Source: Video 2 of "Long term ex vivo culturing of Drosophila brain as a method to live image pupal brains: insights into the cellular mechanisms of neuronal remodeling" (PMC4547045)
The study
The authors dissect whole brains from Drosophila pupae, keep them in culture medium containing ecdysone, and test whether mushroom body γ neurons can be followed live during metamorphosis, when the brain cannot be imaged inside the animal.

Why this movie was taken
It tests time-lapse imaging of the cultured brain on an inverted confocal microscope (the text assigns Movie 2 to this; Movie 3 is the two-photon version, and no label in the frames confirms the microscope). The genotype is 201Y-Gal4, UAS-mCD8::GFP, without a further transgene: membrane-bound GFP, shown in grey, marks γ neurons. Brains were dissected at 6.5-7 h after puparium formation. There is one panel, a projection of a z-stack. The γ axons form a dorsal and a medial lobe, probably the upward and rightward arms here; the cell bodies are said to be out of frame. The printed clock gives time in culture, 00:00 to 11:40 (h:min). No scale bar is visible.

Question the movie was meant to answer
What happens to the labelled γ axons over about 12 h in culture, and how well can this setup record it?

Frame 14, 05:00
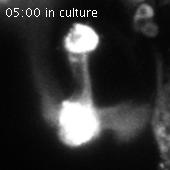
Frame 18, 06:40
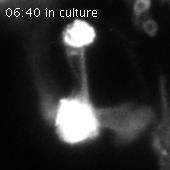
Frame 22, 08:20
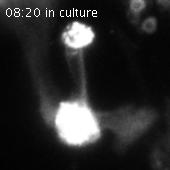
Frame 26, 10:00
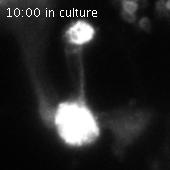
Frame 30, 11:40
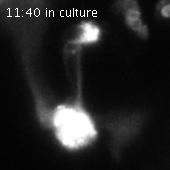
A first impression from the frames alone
A bleb-like speck at the medial-lobe neck seems to separate from the junction and persist for about 2 h. Seen: at 08:45-09:10 the medial edge of the junction carries a small bump. From about 09:35 it reads as a separate faint speck. It stays nearly in place to 11:15 while the junction edge recedes laterally, and is gone at 11:40. The notes report no resolved medial-lobe pieces, so this is the best candidate for a single fragment, at the neck where the lobe fades early. Known: pruning γ axons bleb, fragment and are cleared. Inference: an axon piece left behind or budding near the branch point and later removed. Leaving focus or junction glare receding from a pre-existing structure are alternatives.

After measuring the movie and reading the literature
Bright speck left beside a shrinking nerve junction
In one cultured fly brain that is pruning its axons, one tiny bright speck stays almost still for about two and a half hours while the edge of the bright axon junction moves away from it, then is not seen in the last frame; it is probably an ordinary bead or fragment of pruned axon, but this movie cannot show that it detached or was eaten.

Not testable here, and stated first: whether the speck is attached, at what depth it lies, whose membrane it is, and whether a glial cell took it. The file has projections only, one channel and a stack every 25 minutes.

Gamma neurons of the fly mushroom body prune their larval axons back to the branch point in early metamorphosis. In this confocal movie the branch region is saturated and the medial lobe fades. The first reader noticed a speck at the neck between them.

The speck is real, and it is one event. A spot fit places a compact object near (96,116) in 7 of 7 frames from 08:45 to 11:15, drifting about 2 pixels medially while the junction edge moves about 5 pixels laterally. Under stricter rules it passes 5 of 7 frames, the last two lost because it drifts to the search bound; 26 comparison position-windows pass at most 1 of 7. A looser scan did find a second recurring fit at the lower corner, which failed the stricter test. A clear gap is visible in only 3 frames, from 10:25. In the last frame no compact spot is fitted where an injected one is recovered.

Its history is less certain. It did not move off the junction so much as the bright edge left it behind. An equal spot there would have been found at 07:30-07:55, but the test is weaker at 08:20 and blind beneath the saturated core. At the end, a dot under the dorsal tip stays sharp, but the tissue shifts, so a small depth change could hide one speck.

In the sharper two-photon movie of the same genotype, 6 puncta tracks last at least 40 minutes in the pruning medial lobe, against 0 in the EcR-DN movie where axons do not prune; shuffled frames give 0-1. The control is limited: at a looser threshold the counts are 12 and 3, and faint injected spots are often missed there. With one brain each, this shows that such puncta exist during pruning, not that this speck is one. An ordinary axon swelling or fragment remains the likeliest reading, about 60%.

The source paper describes blebbing and breaks of single axons and notes fast bleaching and low resolution for this setup, without mentioning the speck. Astrocytes surrounding axon fragments at 18 h are published. The finding is one dim example of a known process at most; the original z-slices would settle whether it stays attached or leaves the stack.

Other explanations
These overlap, since some concern origin and some only appearance or loss.
(1) A pre-existing spot uncovered as junction glare recedes: about 50% for how it became visible. For: the edge retreats past it. Against: an equal spot at the same place would have been found in frames 20-21, so it was dimmer, nearer the saturated core or elsewhere then.
(2) Entry into or exit from the stack: about 20% for the appearance, 35% for the frame-30 loss. For: the supplement warns of Z movement, in the first hours, and in frame 30 the dorsal tip shifts 3.7 px and the junction 1.4 px by registration. Against: a dot below the dorsal tip near (73,51) stays sharp in frame 30, so there is no gross loss of focus.
(3) Clearance by astrocytes: about 25% for the loss. Consistent with the literature; no glial label here.
(4) Not a gamma axon (loose debris, a neighbouring cell's process, GFP aggregate): about 20%. For: other dim dots lie outside the lobes, e.g. near (112-116,31) in frames 19-23.
(5) Compression or noise: under 5%. Against: 7 of 7 frames, and at most 1 of 7 at the 26 comparison position-windows. For: the lower-corner fit near (90,140) recurs in the loose scan.

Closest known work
Nearest: PMC4547045 (source, opened). Same: same preparation, live imaging of blebbing and fragmentation of gamma axons. Different: does not describe this speck or follow one fragment at the junction. 
PMC3897647 (opened, passages only): axon fragmentation detectable from about 6 h and essentially complete by 18 h APF; astrocyte membranes surround axon fragments at 18 h APF and clear debris. Same nominal age (the speck is seen at about 15.75-18.25 h), but fixed tissue. 
PMC7988174 (opened, passages only): astrocyte-driven debris clearance; 'scattered dots' scored in newly emerged wild-type adults. 
PMC10565233 and PMC12864445: search results only, not opened. 
Left as new: only the timing and place of one dim, unidentified speck.

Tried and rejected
A residual map along the straightened edge failed on many frames, and where it worked gave only z 1.8-2.3 for the speck in frames 23-25; replaced by a local spot fit with injection and a fixed-position null. A peak-prominence scan was dominated by lobe texture. The ring tracker found the speck in 1 of 7 frames because the bright edge fills its ring, so its near-zero count in the main movie is not used. Control trackers first gave no or partial output and a check crashed. Phase correlation gives near-zero shifts in low-contrast regions and is used only for the frame-30 jump. The earlier reading of the EcR-DN control as clean is narrowed: 3 tracks at contrast 0.3 and poor sensitivity to faint spots.

